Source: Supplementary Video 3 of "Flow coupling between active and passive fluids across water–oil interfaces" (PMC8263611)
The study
The authors confine a cell-free active fluid, microtubule bundles driven by kinesin motors, in water-in-oil droplets compressed into a cylinder-like shape. They vary the geometry of the droplet and of the surrounding oil and follow the flows with tracers.

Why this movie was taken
It tests a millifluidic device with one movable wall (blade) that changes the oil layer thickness without touching the droplet. The droplet (radius about 2.4 mm, height 2 mm) contains fluorescent 3 µm tracer particles (white dots); the microtubules themselves are not shown. Labels mark the blade (tinted pink, left) and the oil (dark brown band); the dark round region with dots at right is part of the droplet. The minimum oil thickness starts at about 1.2 mm, is raised to 2.6 mm (00:33:54–00:34:01) and returned to 1.2 mm (02:00:51–02:00:54). Clock is hour:minute:second, reaching 02:33:42; scale bar 1 mm. The movie opens with a title card, and the authors overlaid text.

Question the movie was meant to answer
Does moving the wall, and so changing the oil layer thickness, affect how the tracers move inside the droplet, and if so how and when?

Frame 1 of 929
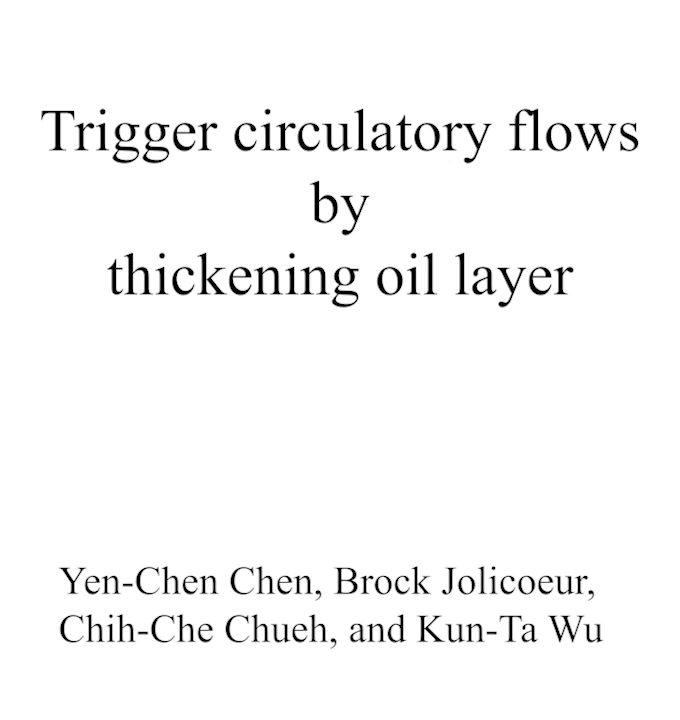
The active fluid is a cell-free reconstruction of cytoskeletal machinery: kinesin motors, fuelled by ATP, walk along microtubules and slide neighbouring filaments apart. In preparations of this kind, clustered motors bridge filaments that a crowding agent holds in bundles, so the bundles extend, buckle, break and re-form, stirring the water around them. Without guidance this stirring is usually chaotic, made of short-lived vortices. In confinement, bundles can align along the boundary and their stresses can add up to one persistent circulation.

Here the boundary is a soft water-oil interface, which lets flow cross-talk occur: the moving droplet surface drags the oil, and the oil's viscous resistance, set partly by how close the solid wall lies, acts back on the active fluid. Moving the blade changes that resistance without touching the droplet, so the experiment asks whether the oil outside can switch the organisation of flow inside. The passive tracers will report the flow, while the microtubules and motors stay unseen.

The state of the fluid cannot be judged yet, because the movie opens on a title card with no droplet or tracers. Its wording, that thickening the oil triggers circulatory flow, is the authors' claim, still to be tested against the tracer motion.

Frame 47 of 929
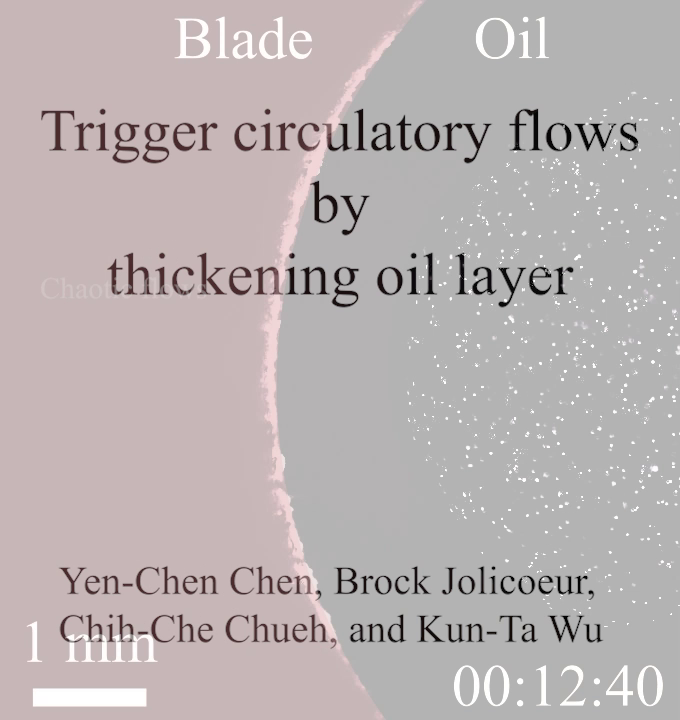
The active droplet is now in view in its starting condition, with the wall close, at 00:12:40, about 21 minutes before the blade is due to move. The oil separating the droplet's flank from the blade is narrowest there, about 1.0 mm by the scale bar and so a little less than the stated 1.2 mm, and it widens to either side. Tracers stay within the rounded aqueous region and none are evident in the oil, so they can report flow inside the droplet but not the oil motion it should induce.

The tracers are scattered through the visible part of the droplet, without an obvious ring or empty core. That fits motor-driven stirring, but also simple mixing during loading, and so few steps, seen through the fading card, cannot show direction or persistence. The emerging "Chaotic flows" label is the authors' reading. If it holds, the nearby wall is probably making the oil resist interface motion strongly enough to keep the bundles' stresses from adding into one circulation.

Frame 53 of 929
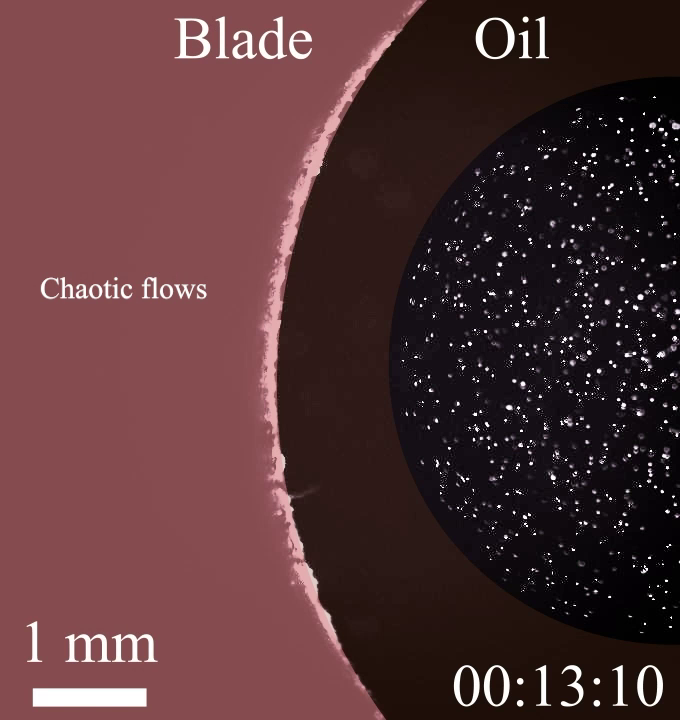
The droplet is still in its thin-oil state, and its active fluid probably keeps stirring without having settled into one circulation. Over these 30 seconds the local pattern of tracers rearranges while their overall spread stays much the same, as expected if sliding, buckling bundles are carrying the beads about. I cannot read a shared direction of travel along the rim. With tracers this crowded, sampled every ten seconds and partly hidden by the fading card, so short a stretch leaves "Chaotic flows" as the authors' reading: compatible with the frames, not proven by them.

The blade does not shift. With the authors' outline of the interface now clear, the aqueous region has a radius of about 2.5 mm, close to the stated 2.4 mm, and the oil gap is about 1.0 mm. Almost exactly the near half of the droplet is in view, its centre lying at the edge of the field. This is a baseline with steady geometry, so a later change in flow can be compared against it.

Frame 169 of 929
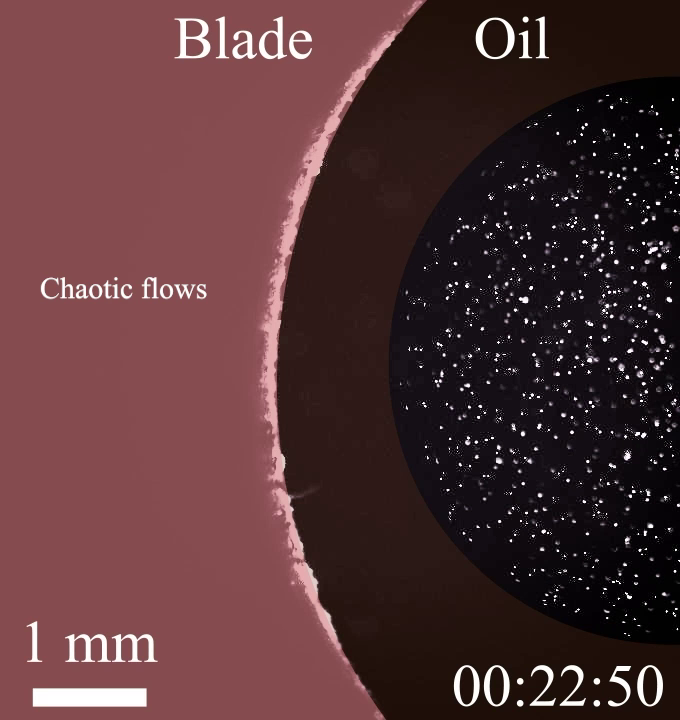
The active fluid stirs vigorously behind thin oil for almost ten more minutes without holding to one direction, so the motors are evidently fuelled but their bundles' stresses are not adding into a lasting circulation. Averaged over each minute, small tracer patches travel at roughly 6 to 8 µm/s. Brownian motion would carry a 3 µm bead only about 20 µm in the whole interval in water, so the bundles' extension and buckling must be driving this.

The sense of travel wanders. On a scale where +1 means every patch moves anticlockwise around the droplet's centre as filmed, 0 means no shared rotation and -1 means all clockwise, the minute averages drift between about +0.4 near 00:17:30 and about -0.3 near 00:20:30. These weak, reversing swings are what short-lived vortices passing through the visible half-droplet would give, and they support the authors' "Chaotic flows".

The tracers stay spread through the droplet without lasting clumps, which argues against steady trapping. The wall holds still, extending the baseline to about 11 minutes before the blade moves.

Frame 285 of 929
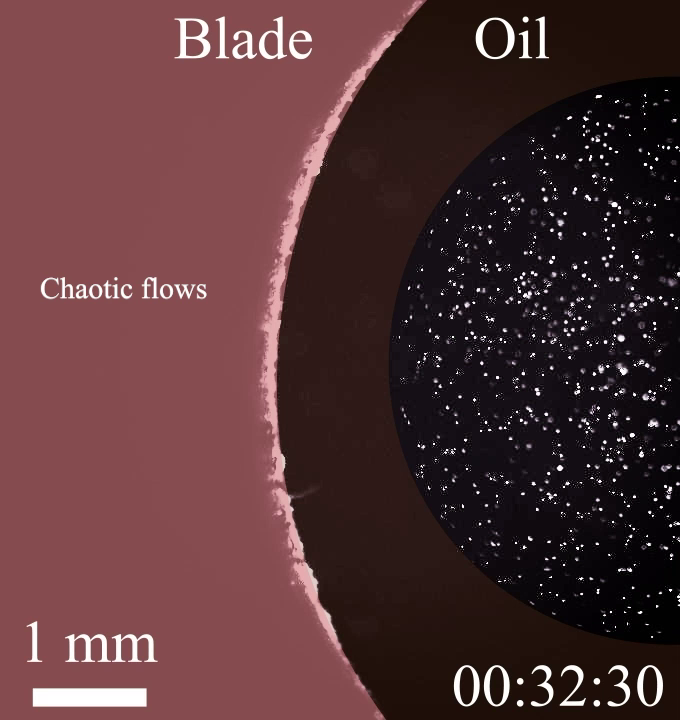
The active fluid is still stirring in its thin-oil state, but toward the end of this stretch it begins to drift weakly clockwise. Until about 00:27 the minute averages show almost no shared rotation, between 0 and +0.1 on the scale used before. They then turn mostly negative and reach about -0.4 near 00:31:40, while tracer patches keep moving at roughly 5 to 7 µm/s. Bundles that extend, buckle and re-form can line up for a few minutes by chance, so a passing vortex as large as the visible half-droplet would explain this without any change outside. The fluid is thus not featureless behind thin oil; its weak rotation simply comes and goes, which still fits "Chaotic flows".

The value of this stretch is as a control. The blade has now held still for about 20 minutes, with flow throughout. Any later circulation must therefore be stronger or longer-lasting than these swings to count as a response. Slow ageing of the bundle network would remain possible, and returning the wall later helps test that.

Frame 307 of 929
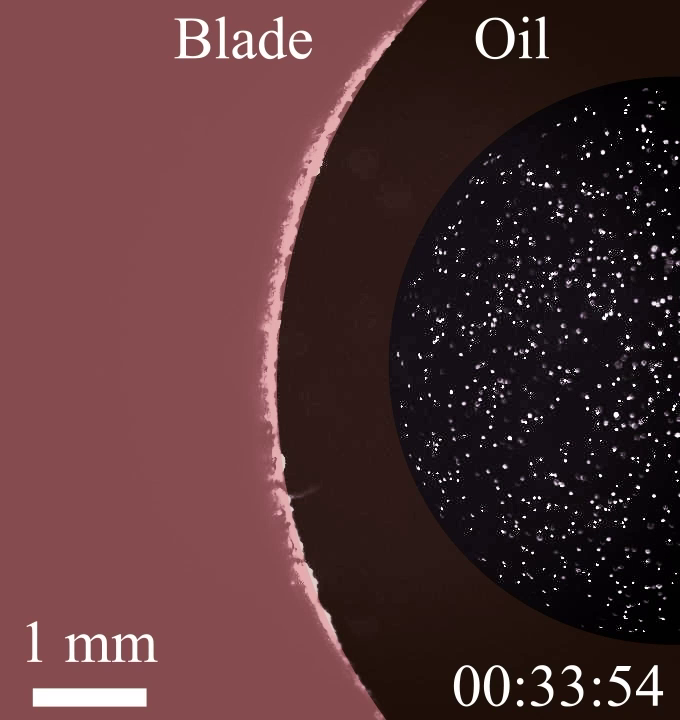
The active fluid reaches the start of the blade movement flowing weakly clockwise rather than without any order. Over the last minute or so the score is about -0.4 to -0.5, and in the final one-second steps, where tracer patches can be followed directly, it is about -0.3. There the tracers move at 6.4 µm/s on average, of which about 2.6 µm/s is net clockwise travel. They shift so little from one second to the next because of the shorter steps between frames, not because the motors fail. Kinesins are evidently still extending and bending bundles fast enough to carry a bead its own diameter in about half a second.

The rotation is partial, with many patches moving across or against it, and the same region drifted the other way a quarter of an hour earlier. It is therefore probably another slow swing of the disordered flow, although it means the fluid does not start from zero rotation. The loss of the "Chaotic flows" label is an edit by the authors, not a transition.

The blade has not visibly moved at 00:33:54, so the oil's resistance should be unchanged. This is the last thin-oil reference before the oil thickens.

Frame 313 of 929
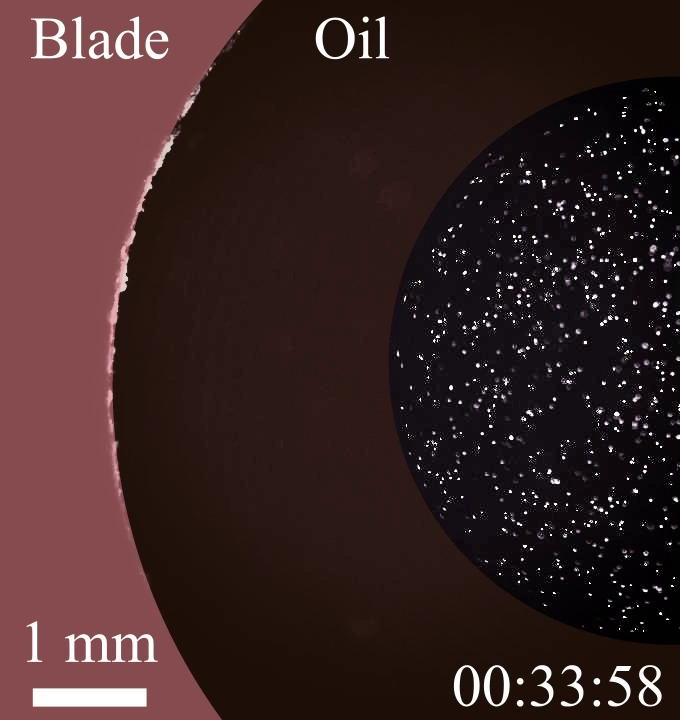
The droplet's surroundings have now been changed while its active fluid continues as before. The blade does not simply withdraw: it first lurches toward the droplet, squeezing the oil gap from about 1.0 to about 0.6 mm. It backs off again, then between 00:33:57 and 00:33:58 jumps outward, leaving about 2.4 mm by the scale bar. That is 0.2 mm short of the stated value, the same offset as before.

Inside, the tracers keep moving at 6.4 µm/s before, during and after the jump, with the same weak clockwise drift of about 2.5 µm/s and no net push toward or away from the wall. So neither the brief squeeze nor the withdrawal shoves the aqueous fluid or redirects it. With the wall farther away, flow induced in the oil should be sheared less steeply, so the oil should resist interface motion less. Any shift to steadier circulation would probably be slower, because motors must extend and realign bundles until their stresses add up. An immediate jolt from the blade would have been a separate effect, and none occurs.

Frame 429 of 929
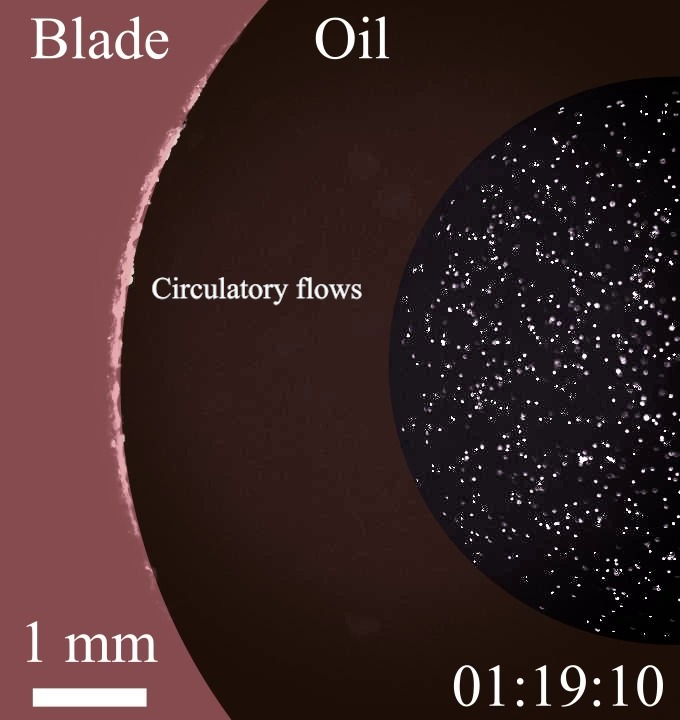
With the oil now thick, the active fluid reorganises over many minutes into one circulation, and its tracers turn the opposite way from before. In the first two and a half minutes nothing builds up: the weak clockwise drift fades, from about -0.3 to near zero. The authors' "Developing circulatory flows" label appears at about 00:35:55. From 00:37:30 the movie skips ahead by 100 seconds at a time, too coarse to follow direction, so the onset cannot be dated.

When ten-second sampling resumes at 01:16:50, tracers already travel anticlockwise, past the flank nearest the blade and on around the visible half-droplet. The score climbs from about +0.4 to +0.7 by 01:19:10, beyond any thin-oil swing, with a net drift of about 5.5 µm/s midway between centre and rim. The "Circulatory flows" label fades in at about 01:17:40.

Flow in millimetres of oil should adjust within seconds, so the slow step is probably inside the droplet, where motor-driven bundles must realign until their stresses add up. The change of sense suggests that the boundary does not dictate handedness, though this is one droplet. After settling slightly, the gap holds near 2.4 mm. Thicker oil is therefore a plausible trigger, though ageing of the network remains possible.

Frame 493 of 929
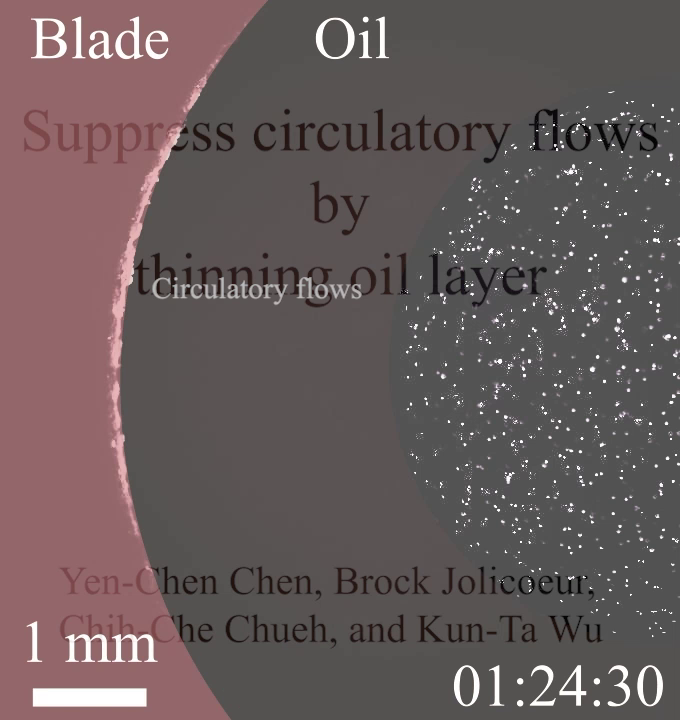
The active fluid now sustains one coherent circulation, about 50 minutes after the oil was thickened. Averaged over five minutes, tracers run anticlockwise through most of the visible half-droplet, with a score of about +0.7, and every separate minute agrees in sense. Net drift is nearly 6 µm/s midway between centre and rim and clearly slower close to the interface, as expected if the oil still resists the droplet's surface, although the shallower, curved rim may also contribute.

The tracers move at roughly 6 to 7 µm/s in single-minute averages, no faster than behind thin oil. What has changed is therefore direction, not vigour: bundle stresses now add up instead of cancelling. At this scale viscosity would stop an undriven flow within seconds, so kinesins must still be sliding filaments and renewing the stress.

The blade holds still, so the oil's resistance should be unchanged. The title card fading in announces suppression by thinning, a claim yet to be tested. If returning the wall restores chaotic stirring, one-way ageing becomes a weaker explanation.

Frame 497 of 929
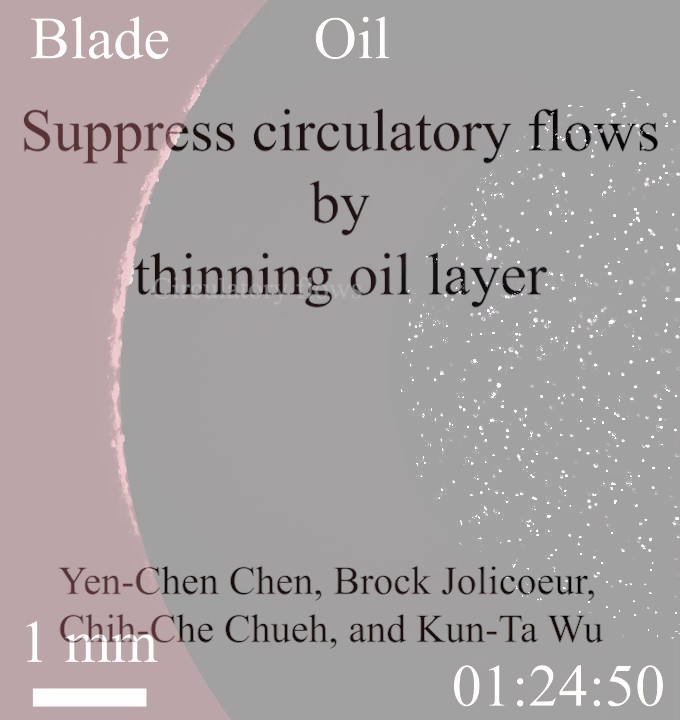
The active fluid probably keeps circulating over these 20 seconds, because nothing acting on it has changed: the blade holds still, with the oil gap near 2.4 mm. The bead pattern differs again at each ten-second step while beads stay spread through the visible droplet, as expected if kinesins keep sliding bundles and stirring the water. Two steps seen through a fading card are too few to measure a shared direction on their own, so this stretch neither adds to nor weakens the anticlockwise circulation found just before it.

Neither the fading of the "Circulatory flows" label nor the fainter look of some beads reports a loss of flow or tracers, since the title card is being laid over the image. Its wording concerns the wall's return, still about 36 minutes away. Any decline before 02:00:51 would therefore point to fuel depletion or network ageing, not to thinner oil, which makes the coming thick-oil stretch the baseline for the reversal.

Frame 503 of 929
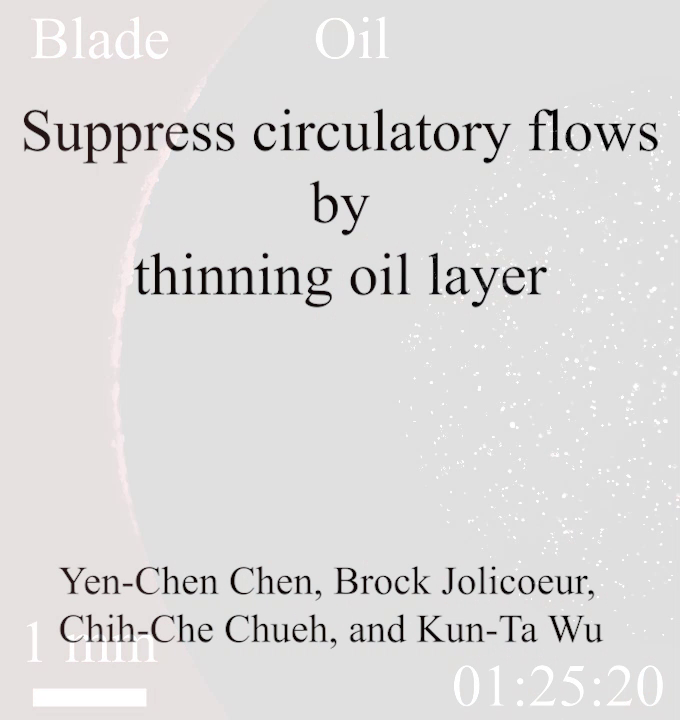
The active fluid shows no visible change of state over these 30 seconds, and its driving conditions are the same: blade and droplet flank hold still, so the thick oil should resist interface motion as before. The beads remain spread through the visible droplet and their arrangement still differs between samples, compatible with continued motor-driven transport. The title card now hides the dimmer beads, so their apparent loss says nothing about the fluid, and neither speed nor shared direction can be judged here.

Whether the motors stay fuelled matters for the coming test. In comparable preparations, an enzyme system regenerates ATP and sustains kinesin activity for hours, so exhaustion by 01:25:20 would be unexpected, though this movie does not measure ATP.

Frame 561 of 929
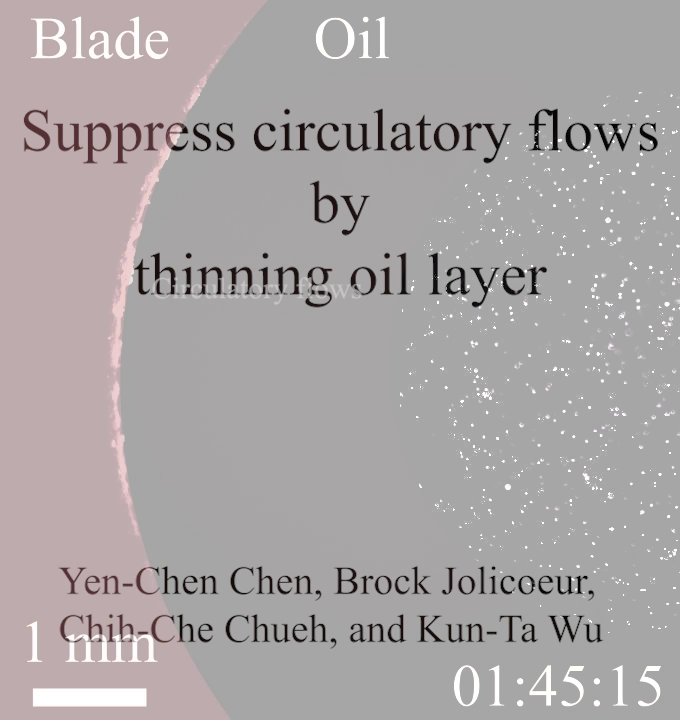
The active fluid has now spent about 71 minutes behind thick oil, and the authors label it "Circulatory flows" again, so they read the circulation as persisting until shortly before the reversal. The movie skips almost 20 minutes behind its title card, so nothing here shows how the flow behaved in between. The beads have a new arrangement, whereas Brownian motion would have moved each only some 20 to 30 µm. Flow must therefore have carried them for at least part of the gap, but a single new sample cannot show that it is still running or circulating.

The beads remain spread through the visible droplet, with a few small tight groups. These could be beads caught on bundles or gathered briefly by flow; if they persist, an ageing, clumping network becomes more likely. The oil gap is still about 2.4 mm, leaving nearly 16 minutes of unchanged boundary in which to check for decline before the wall returns.

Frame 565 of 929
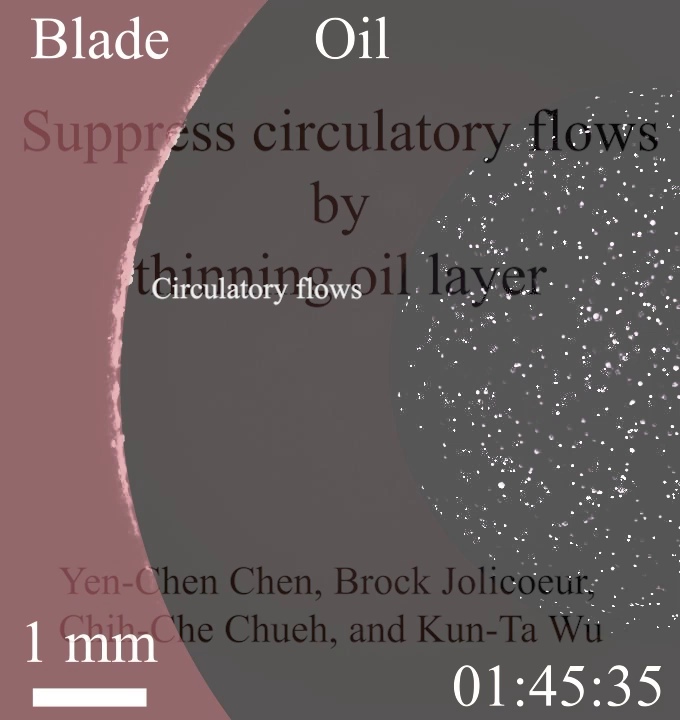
The active fluid is still flowing, because one bead can now be followed and moves too far for Brownian motion. This especially bright bead, partway between the droplet's interior and its lower flank, appears at three sampled times and shifts about 60 µm toward the blade side in 20 seconds, or about 3 µm/s. Diffusion would give only 3 to 4 µm. Kinesins are therefore probably still sliding bundles and renewing the stress, which answers the doubt left by the 20-minute jump.

The bead's path runs oblique to the rim, and a chaotic eddy or a circulation could each produce it. Two ten-second steps under the fading card are too few to measure the shared direction of its neighbours, so whether the circulation seen before the jump still runs is not settled here; the returning "Circulatory flows" label is the authors' reading. The beads look brighter only because the title card is fading.

The blade holds still with the thick oil unchanged, so this is a pre-reversal baseline showing that the motors had not run down.

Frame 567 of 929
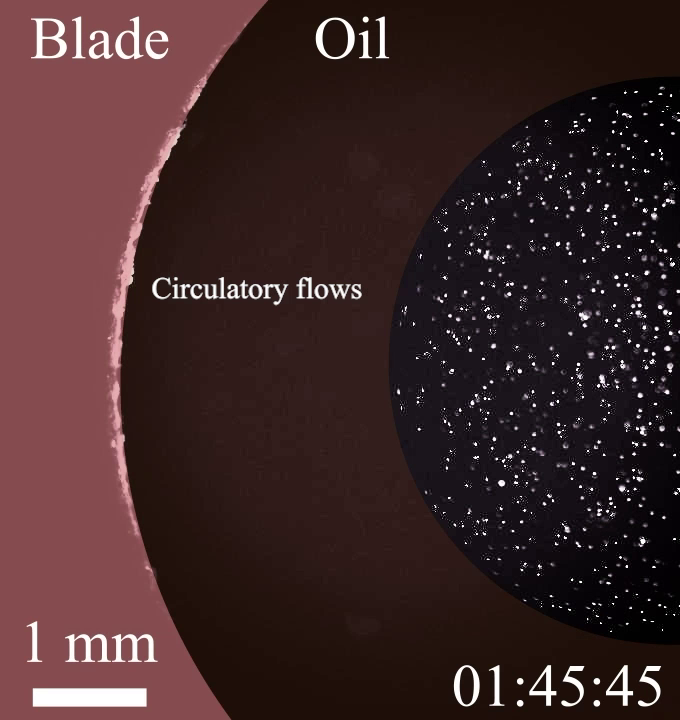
The active fluid shows no visible change of state over these ten seconds, although the followed bead slows a little. The especially bright bead between the droplet's interior and lower flank shifts by about 20 µm, or 2 µm/s, against about 3 µm/s just before. Motor-driven bundles extend and buckle unevenly, so the bead may be in a slower patch or briefly held up on a bundle. One bead over one step does not show that the motors are running down.

With the title card gone, dim beads are visible again right up to the interface, confirming that their earlier loss came from the overlay, not from tracers clumping or leaving. They show no ordered band, which a circulation need not form. A single step is too short to measure a shared direction, so it cannot say whether the circulation recorded before the jump persists. The oil gap stays near 2.4 mm, leaving about 15 minutes of unchanged resistance before the wall returns.

